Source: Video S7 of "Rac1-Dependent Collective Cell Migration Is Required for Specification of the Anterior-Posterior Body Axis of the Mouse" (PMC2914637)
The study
The authors image the anterior visceral endoderm (AVE), a group of cells in the epithelium covering the early mouse embryo, which moves from the distal tip towards the embryonic/extra-embryonic boundary. They compare wild-type and Rac1 mutant embryos to test what Rac1 does in this movement.

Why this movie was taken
It is a close-up of one leading cell on the anterior surface of a cultured wild-type embryo dissected at about e5.6, taken from a wider time-lapse (Video S1). Hex-GFP (green) marks AVE cells. The same field appears twice: left, fluorescence alone; right, with the tracked cell painted by hand (pink in the frames shown; the caption's "blue" is its colour in Video S1). Each frame is an individual confocal section chosen at that time point, aligned on the centre of the cell body, so net travel of the cell is not shown. The source was imaged every 10 min; the clock (h:min) runs from 0:00 to 2:00. The file has 12 frames, so one time point may be missing. No scale bar; orientation not stated.

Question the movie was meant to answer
How do the outline and edges of a single leading AVE cell behave over time?

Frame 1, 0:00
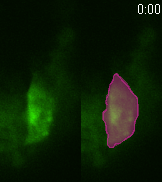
The visceral endoderm is a single-layered epithelium wrapped around the epiblast and extra-embryonic ectoderm of the early mouse embryo. At about e5.5 its AVE cells move from the distal tip toward the embryonic/extra-embryonic boundary, and signal inhibitors they secrete, such as Cer1 and Lefty1, then help set where anterior will be. These cells must advance while surrounded by epithelial neighbours. Rac1, which in many migrating cells drives branched actin assembly through the WAVE complex, is the candidate motor switch. This wild-type cell tests whether a leader behaves like an actively crawling cell, with changing protrusions, or keeps a passive epithelial outline.

At the start the cell is compact and elongated, tapering to a faint point at one end and with an angular corner at the other; no long projection is visible in this section. The taper could be a short protrusion or simply a corner squeezed between neighbours, and one frame cannot separate these. Hex-GFP fills the cell, reporting Hex expression and its shape rather than actin; the brighter patch along one side probably reflects thicker cytoplasm or the nuclear region. Weaker signal alongside probably comes from other AVE cells, dimmer or out of focus. Because frames are centred on the cell body, they can reveal shape changes but not migration speed.

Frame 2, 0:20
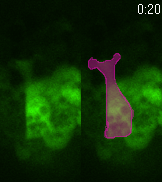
The leading cell now looks like a crawling cell: from the end that tapered at the start, it has a projection about a third of its total length, with a narrow neck and a splayed tip. That favours the earlier taper being a site of protrusion rather than only a squeezed corner. The side arm toward the darker, Hex-GFP-poor side is clear in the fluorescence; the opposite prong is fainter and rests more on the hand tracing. AVE projections are known to arise basally and slide beneath the visceral endoderm cells ahead while the epithelium stays sealed apically (PMC11511681, PMC3042994), so the fork may be probing there, probably by local actin assembly of the kind Rac1 drives. Neither basal position nor actin is shown here. The opposite end looks blunt, but in the wider film of this embryo (Video S1) the authors paint a trailing AVE cell over that part, so only the protrusive end is secure.

Hex-GFP neighbours appear against one flank, and dark round spaces, probably the apical vacuoles of visceral endoderm (PMC6629654), appear inside the cells. The wider film shows those neighbours already beside the leader at 0:00 and the embryo apparently turning, so this section differs and some of the extension may have existed out of plane.

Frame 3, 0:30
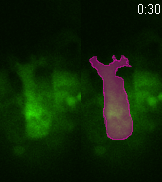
The leading cell keeps its front at the same end while remodelling it, as expected of a cell with a stable protrusive side and a restless edge. The forked projection has persisted for ten minutes and its neck has about doubled in width, with Hex-GFP filling it more continuously, so cytoplasm has probably moved into it. The cell's overall length has barely changed, so this is reshaping rather than further extension. The second prong, which rested more on the tracing at 0:20, now has faint fluorescence of its own and curves beside a dark space, perhaps an unlabelled neighbour it is probing around. Its traced spikes could be filopodia, but they are too faint in Hex-GFP to be sure.

The far end now looks smoothly rounded, but this need not be the leader's rear. In Video S1 the leader is painted over only about the front two-thirds of this outline, and a trailing AVE cell occupies the rest; the two probably overlap in depth. The shape there is therefore weak evidence for rear contraction. Neighbours look dimmer and separated and the dark vacuole-like spaces are less distinct, probably because the section has changed; this is not evidence that the cell has detached, and some widening could share that cause.

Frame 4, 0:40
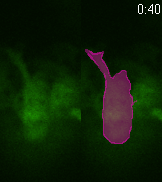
The leading cell appears to be resolving its fork: one arm is kept and lengthened while the other is lost. The arm on the side away from the Hex-GFP neighbour is now a slender, curved process, clear in the fluorescence, and its tip lies farther from the cell body than before. The opposite prong has gone, leaving a broad shoulder at the front of the body. The whole-depth view of this moment (Video S1) also shows weaker signal where that prong was, so at least part of the loss is probably real rather than a move out of this dimmer section. Such selection is typical of exploratory migration, where a protrusion that gains adhesion is probably stabilised and competing ones lose actin support and retract. Adhesion and actin are not seen here.

The cytoplasmic filling suggested at 0:30 did not consolidate into a broad front: the process is thin again and the body behind it wider, so cytoplasm may have drawn back. Long processes still leave from one end only; the rounded opposite end may still include the trailing cell. The tiny side spike rests on the tracing alone.

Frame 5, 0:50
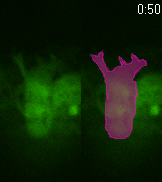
The leading cell now works its whole front rather than committing to one process. The shoulder on the neighbour's side has spread forward into a broad, dim apron ending in a splayed arm, which leans past the front of the adjacent Hex-GFP cell. Weak fluorescence supports the apron, the arm and one small spike between the arms, though their finer points rest on the tracing. Low cytoplasmic GFP fits a thin, lamellipodium-like sheet, probably pushed out by branched actin, which is not labelled.

The slender process persists but its free length is about a quarter shorter. Its base lies about as far from the rounded far end as before while its tip has come back, so partial retraction explains this at least as well as being overtaken by the advancing front. The cell had therefore not settled on one arm at 0:40. Signal on the neighbour's side has also risen in the whole-depth view (Video S1), so the lost prong more probably regrew than merely returned to the section. The neighbour and vacuole-like spaces are sharper here, so a changed optical plane may exaggerate the spread. A dim transverse band across the middle of the outlined body may mark where the leader overlaps the trailing cell behind it.

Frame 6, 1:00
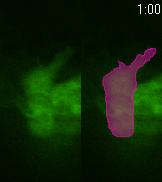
The leading cell has switched its main protrusion from one side of its front to the other. The slender process away from the Hex-GFP neighbour, the longest arm at 0:40, is now absent from both fluorescence and tracing. It is absent from the whole-depth view too (Video S1), so it has truly retracted rather than left this section. Meanwhile the neighbour-side arm has grown by about half, and its Hex-GFP is clear enough that the extension does not rest on the tracing alone. It reaches obliquely ahead of the neighbour, leaving a dark gap that could hold an unlabelled cell.

Brighter Hex-GFP now fills much of the former dim apron, so cytoplasm has probably followed the thin sheet forward, although a shifted section could do the same. Such turnover suggests local, competing sites of actin assembly, perhaps Rac1-driven, confined to one end of the cell. The outlined body has a waist near its middle, and the wider film paints a trailing AVE cell behind about that level, so the smooth far end may not be the leader's own.

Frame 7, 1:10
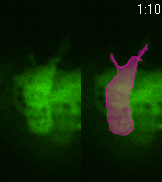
The leading cell keeps reworking its front and again appears to bear two processes, so the switch to one side at 1:00 was not a commitment. A slender process has grown on the side away from the Hex-GFP neighbour, near the small spike traced at 1:00; weak fluorescence supports it. Its narrowness suggests bundled actin, as in a filopodium, but actin is unlabelled. The neighbour-side arm has a broader, GFP-filled base and a thin, dim outer part. Its tip is about as far forward as before, so it has thinned more than retracted, perhaps as cytoplasm drew back toward the base.

Hex-GFP and dark vacuole-like spaces now lie outside the tracing on the far flank, in a second adjoining AVE cell that the authors paint separately in Video S1. Part of the broad shoulder I assigned to the leader at 1:00 may therefore have been that cell, and a changed section could explain some of the apparent narrowing. The new slender process stands ahead of this cell as well and is not painted as the leader's in the wider film, so its owner is uncertain. The neighbour-side arm is painted as the leader's in both films.

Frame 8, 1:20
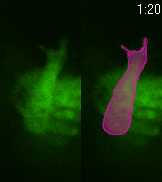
The leading cell is now filling in the front between its two processes rather than reaching farther. The concave edge joining them has moved forward by about a sixth of the outlined length, while the neighbour-side tip has gained little, since faint Hex-GFP already extended beyond its tracing at 1:10. Cytoplasm has probably followed a thin sheet forward, perhaps driven by branched actin: Hex-GFP fills a flared stalk well ahead of both flanking cells. The opposite spike is shorter and sits farther forward and closer to the stalk, so it may be the old one partly absorbed or a new one; in Video S1 both prongs of this fork are painted as the leader's.

The outline narrows toward the stalk, but its broad, smooth far end is painted as the trailing AVE cell in Video S1, so the taper may come partly from two overlapping cells. The angular shoulder has gone, and weaker Hex-GFP outside the tracing supports a second adjoining cell there. The neighbour's changed internal pattern suggests a different section, so some stalk may already have existed out of plane.

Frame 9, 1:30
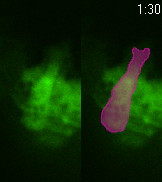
The leading cell has pulled in its finest extensions while keeping the ground its front gained. Both slender processes seen at 1:20 are reduced to short, blunt corners, shortening the outline by about an eighth, yet the concave edge between them lies almost as far from the far end as before. This fits thin protrusions turning over faster than the broader stalk behind them, perhaps as their actin disassembles. The forked tip is only a faint haze in Hex-GFP, which spreads slightly beyond the tracing, so its corners rest mostly on the tracing and fine spikes could be missed.

The stalk is narrower and dimmer, while Hex-GFP is brightest at its base, so the cytoplasmic filling I described at 1:20 has not been sustained in this section. Cytoplasm may have drawn back, but both flanking cells also show changed internal patterns, with sharper vacuole-like spaces, so a different optical depth could explain much of the dimming. The broad far end is dimmer and mottled compared with the bright stalk base; the wider film (Video S1) gives that part to the trailing AVE cell, so it says little about the leader's own rear.

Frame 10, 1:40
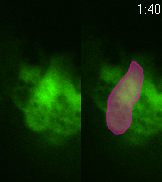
The leading cell's front has become broader and more diffuse in this section, and its outline is about a seventh shorter with the forked tip drawn as one blunt point. The stalk has probably not been taken in completely. A broad, dim apron of Hex-GFP continues ahead of the tracing, about as bright as processes that were traced earlier, and reaches nearly as far as the tip did at 1:30. In the whole-depth view (Video S1) the leader still carries a wide process ahead of this outline. A changed section or a spreading, thin front therefore fits better than full retraction.

The front half of the outline is clearly wider and filled with bright Hex-GFP, so cytoplasm has probably gathered behind the apron. Because frames are centred on the cell body, the body may equally be advancing into a stalk anchored ahead. The dimmer rear half overlaps the trailing AVE cell painted in Video S1, so the contrast between the halves may involve two cells.

A thin, faint spike now stands ahead of the far-flank cell, which suggests that this AVE cell has begun to protrude; the wider film paints it as that cell's.

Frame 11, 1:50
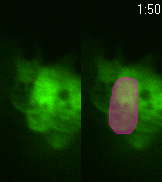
The leading cell's traced body is now compact and blunt, nearly a quarter shorter than at 1:40, but a dim process persists ahead of it. On the neighbour's side a faint, tapered extension of Hex-GFP runs obliquely forward, well beyond the tracing. The whole-depth view (Video S1) shows it more brightly and paints it as the leader's. The cell has therefore probably not rounded up completely: much of the shortening comes from a section, or a tracing, that leaves this process out. A body catching up with an anchored front would also shorten the outline here.

The taper within the outline is gone. Its front half stays much brighter than its rear half, with a fairly abrupt change between them. This could be one AVE cell with vacuoles or its nucleus toward the rear, or the bright leader overlapping the dimmer trailing cell that the wider film paints there, so it does not settle the leader's polarity.

The far-flank AVE cell now bears two short, faint prongs, where one spike stood at 1:40, so its front has become active while the tracked cell shortens. A sharply defined vacuole-like space in the near neighbour again suggests a changed section.

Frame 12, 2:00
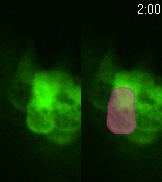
The leading cell ends the movie with a compact traced body, but its front is not fully withdrawn. The tracing is about a sixth shorter than at 1:50, while bright Hex-GFP runs well beyond the traced front and its forward limit has barely moved. The faint oblique process on the neighbour's side is still present though about half as bright, so it may be retracting or leaving the section; the whole-depth view (Video S1) still shows a broad process there, painted as the leader's.

The rear is now a crisp, rounded Hex-GFP rim around a dimmer interior, probably thin cytoplasm around vacuoles or the nucleus. Other AVE cells in this embryo show a brighter front and a vacuolated, rimmed rear within one cell (Videos S5 and S6), but the wider film gives this rear to a trailing cell, so its owner remains open. On the far flank the two prongs have given way to one larger tapered process, so that AVE cell is probably protruding too.

Over two hours this wild-type leader repeatedly extended, forked and lost processes from one end, and its final compaction is only partly supported. This favours active, intermittent crawling over passive displacement, but cannot by itself implicate Rac1.

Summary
AVE cells must travel through the visceral endoderm while remaining part of that epithelium. Other work shows that they send projections from their basal side while apical junctions are remodelled (PMC11511681); neither basal position, actin nor adhesion is labelled here. At 0:00 the Hex-GFP leader was compact and tapered. By 0:20 it had a forked projection at the tapered end, and at 0:40 one long, slender process dominated. A broad, thin apron appeared at 0:50, and the main protrusion had changed sides by 1:00. Two processes were present at 1:10, then cytoplasm-filled ground appeared between them at 1:20. The tracing shortened from 1:30 and was compact by 2:00, but dim Hex-GFP, and the whole-depth view of the same embryo (Video S1), still show a leader process ahead of it, so the final retraction is overestimated. In that wider film a trailing AVE cell is painted over the rear part of the outline from 0:20, so the smooth rear may not be the leader's. The pattern fits intermittent crawling with short-lived protrusions, but body-centred frames cannot link any protrusion to a forward step.

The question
The movie answers this partly. The leader's front is dynamic: long processes form, fork, change sides and disappear within ten to twenty minutes, nearly all from one end. The fluorescence itself best supports the slender process at 0:40, the neighbour-side arm at 1:00 and 1:10, and the stalk at 1:20 and 1:30; the whole-depth view confirms the change of side between 0:50 and 1:00. The rear edge, the owner of the far-side spike at 1:10 and the boundary from 1:40 to 2:00 are disputed. One wild-type cell shows neither how typical this is nor Rac1's role. For comparison, a traced cell in a Rac1 VE-deleted embryo (Video S13) stayed nearly round, length to width 1.1 to 1.4, with only brief thin spikes. The outline here ranged from 1.7 to 4.1, perhaps inflated by overlap; one cell of each is suggestive only.

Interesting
1. The protrusive end persists although individual processes change sides (0:40 to 1:10). A stable polarity cue may bias several competing actin sites. I am moderately confident in the pattern, less in the cause. Membrane-labelled mosaic cells, with a Rac activity sensor and full z-stacks, would test it and would also separate the leader's rear from the trailing cell.

2. The bright front half and dimmer, rimmed rear at 1:50 and 2:00 may reflect normal cell layout, with vacuoles or the nucleus rearward. Single AVE cells in Videos S5 and S6 look like this, and visceral endoderm carries large apical vacuoles (PMC6629654), so the rear may be the apical side. My confidence is low to moderate, because here the halves may be a leader overlapping a trailing cell. Nuclear and lysosomal markers, followed in three dimensions, would decide.

3. The far-flank cell shows a thin spike at 1:40, two prongs at 1:50 and a tapered process at 2:00, as the tracked cell's tracing becomes compact. In Video S1 the leader is round without a process by 2:20 while the flank cell stays extended. AVE cells may hand over the lead, perhaps through contact or tension, though the two protrude together for a time, so they do not strictly alternate. This is speculative from one embryo. Tracking all leaders for longer would show whether such handovers exceed chance, and ablating one would test whether its neighbour responds.

